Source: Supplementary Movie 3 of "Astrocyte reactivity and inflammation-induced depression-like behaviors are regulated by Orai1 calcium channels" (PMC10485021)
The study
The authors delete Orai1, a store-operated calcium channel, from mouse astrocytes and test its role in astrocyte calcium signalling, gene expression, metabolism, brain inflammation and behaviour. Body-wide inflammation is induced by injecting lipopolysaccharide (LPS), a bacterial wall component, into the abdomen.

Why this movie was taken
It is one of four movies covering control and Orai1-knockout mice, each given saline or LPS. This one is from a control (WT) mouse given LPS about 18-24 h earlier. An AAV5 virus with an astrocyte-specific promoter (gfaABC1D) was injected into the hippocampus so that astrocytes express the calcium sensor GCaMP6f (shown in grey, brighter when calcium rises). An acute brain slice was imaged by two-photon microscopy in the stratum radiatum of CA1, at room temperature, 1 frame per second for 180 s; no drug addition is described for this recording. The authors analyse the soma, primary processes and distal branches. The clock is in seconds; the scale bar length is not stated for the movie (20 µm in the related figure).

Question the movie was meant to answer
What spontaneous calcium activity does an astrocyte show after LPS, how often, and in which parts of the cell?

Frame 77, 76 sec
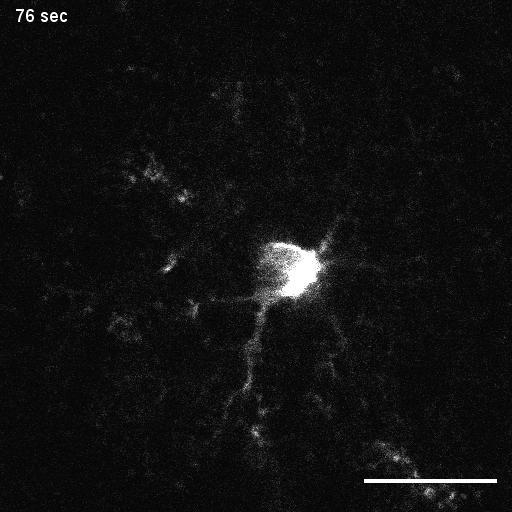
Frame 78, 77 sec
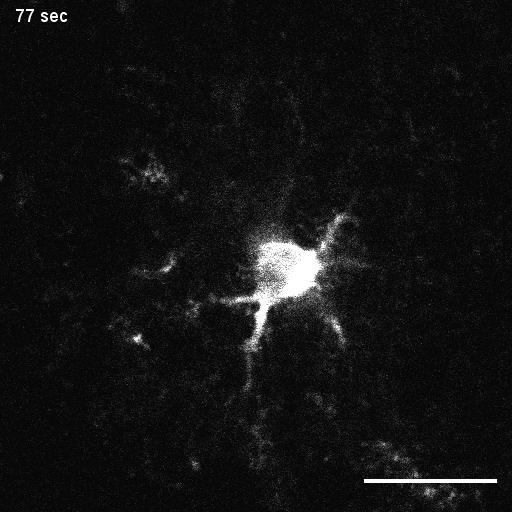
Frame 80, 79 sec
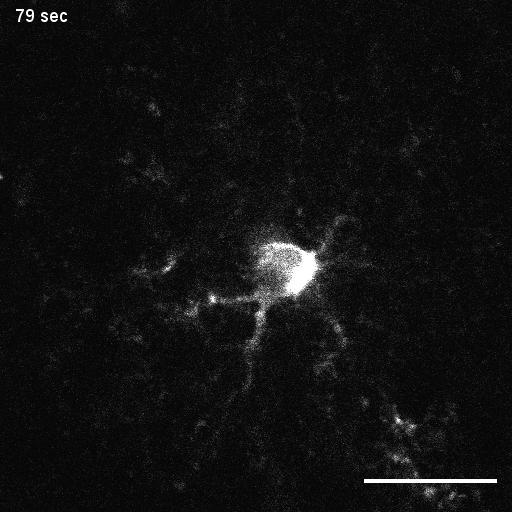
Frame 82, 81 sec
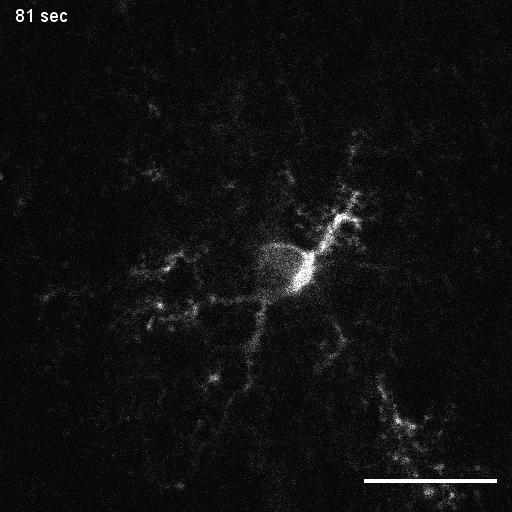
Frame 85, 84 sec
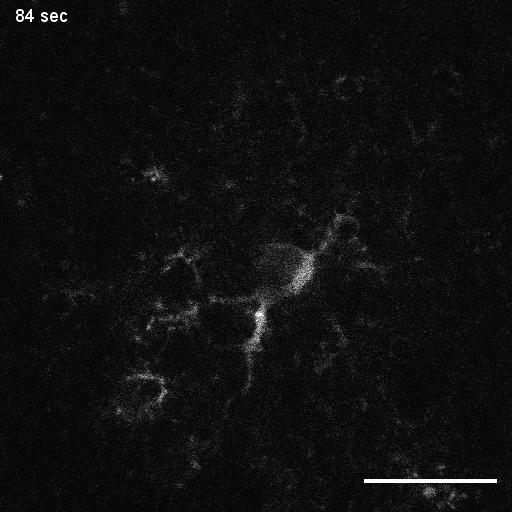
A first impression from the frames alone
Full somatic firing may need near-coincident activity in two processes. Seen: at 143 s (frame 144) the inner half of the primary process, the side branch and the start spot of the opposite-pole process are all raised, and the soma then fires at 145-146 s. Before the first full somatic event at 76 s, the primary process was active at 73-75 s. In contrast, strong opposite-pole firings at 104-106 and 136-137 s occur while the inner primary process is quiet, and the soma fails. Saturating primary events at 9 and 13-16 s, with the opposite-pole process quiet, give only partial somatic rises. Known: IP3 receptors are co-activated by IP3 and calcium, so converging inputs can add up. Inference: the soma may act as a coincidence detector across processes instead of following any single strong one. Against a strict rule: the weaker response at 158-162 s follows opposite-pole activity alone, and at 75 s the opposite-pole process was still at rest. With two full events, chance is possible.

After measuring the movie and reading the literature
No clear two-branch rule for soma firing
In this one astrocyte the cell body lit up fully twice; the two branches named by the first reader were jointly active before only one of these, and most moments with two active branches produced no full response.

The proposal is that an astrocyte soma fires fully only when the primary process and the opposite-pole process are active together. The test rests on one cell with two full somatic events, so it can contradict a rule but hardly establish one.

The second event looks largely as described. The inner primary process and side branch are raised at 143 s, the opposite-pole process fires at 144 s, the adjoining soma edge brightens at 145 s and the whole soma at 146 s. The primary process is back at rest by 145 s, so invasion from the opposite pole suffices.

The first event does not fit the named pair. At 73-75 s only the outer part of the primary process is active and the opposite pole is at rest. The named pair therefore precedes 1 of 2 full events. It also fails once: the same outer segment fires at 135 s and the opposite pole at 136-137 s, without a somatic response. Shifted controls give p 0.17-0.25.

One measurement goes against my own first reading. A pixel search found a right-hand branch firing at 75 s, one second before the first event, about 6 um from the soma. Nothing within 30 pixels of the soma was active then, and at 76 s signal falls away from the soma. At one frame per second I cannot separate a fast wave from that branch from an event born in the soma or out of plane. Counting any two of five processes, both full events qualify (2 of 2), but so do at least ten episodes without full firing; shift p runs from 0.03 to 0.39 with the setting, and the fifth process was added after seeing it. This leaves a weak, permissive form open. The right branch alone was strongly active six times and full firing followed once. The opposite pole alone at 153-162 s raised the soma partially.

Only the knockout-saline movie is otherwise testable: 0 of 2 somatic onsets follow two active processes within 3 s, 1 of 2 within 5 s, and three processes at 98-103 s had no effect.

The paper's relevant figures plot each compartment separately, without order or coupling. Conditional spread to the soma, a spatial threshold and model summation are published.

Seen: the timings and counts. Untested: cause, mechanism, IP3 involvement and any effect of LPS. The named coincidence rule is not supported; what remains is mostly known behaviour.

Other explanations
1. Coincidence of primary and opposite pole (first reader). For: 145 s. Against: absent at 76 s, fails at 137-138 s, shift p 0.17-0.25. About 4%.
2. Convergence of any two processes as a necessary but insufficient condition. For: 2 of 2 full events; p 0.03 at one setting. Against: at least ten non-firing joint episodes at that setting, joint 1-s windows are 9% of the time, 3-s windows 29%; p 0.07-0.39 otherwise; ROI added post hoc; Movie 2 gives 0 of 2 within 3 s. About 12%.
3. Soma-first (or out-of-plane) origin of event 1. For: no active pixels within 30 px at 75 s, signal falling away from the soma along both processes at 76 s. Against: right branch active at 75 s. About 35% for that event, compatible with the best reading for event 2.
4. Threshold on total active arbor. Against: event 1 followed a low share (2.0%); one plane only, so not excluded. About 10%.
5. Artefact. Drift corrected, no repeated frames found (minimum frame difference 6.4), saturation clips amplitude but not onset. Under 3%.

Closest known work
Nearest: PMC11089000 (opened, passages), hippocampal astrocytes in awake mice: process signals conditionally reach the soma, others fade, depending on arousal and prior activity; a few somata show no lag. Same: conditional spread with failures. Differs: population delays, not named process pairs, no LPS.
PMC11649242 (opened, passages), cortex in vivo: soma active when more than about 23% of domains are active. Same: summation of processes. Differs: sensory-evoked, total area.
PMC6482266 (opened, passages), model: signals in several processes sum in space and time at the soma, then spread back. Same: essentially the proposed idea. Differs: no experiment.
PMC10278990 and PMC6284150: abstracts only.
Left as new: only a two-named-process rule, which this cell does not support.

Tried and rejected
Circular shifts for primary, opposite pole and their conjunction and for inner/side/any primary at 3 and 5 s: not significant. Any-two-of-five at six settings: one below 0.05, post hoc. Whole-arbor and near-soma active area: does not separate firing from failing moments. Unbiased pixel-cluster search around the soma at 73-75 s: overturned my earlier statement that neighbouring branches were at rest. Movie 2 joint counts: no support at 3 s, weak 1 of 2 at 5 s. Movies 1 and 4 gave no usable somatic onsets.

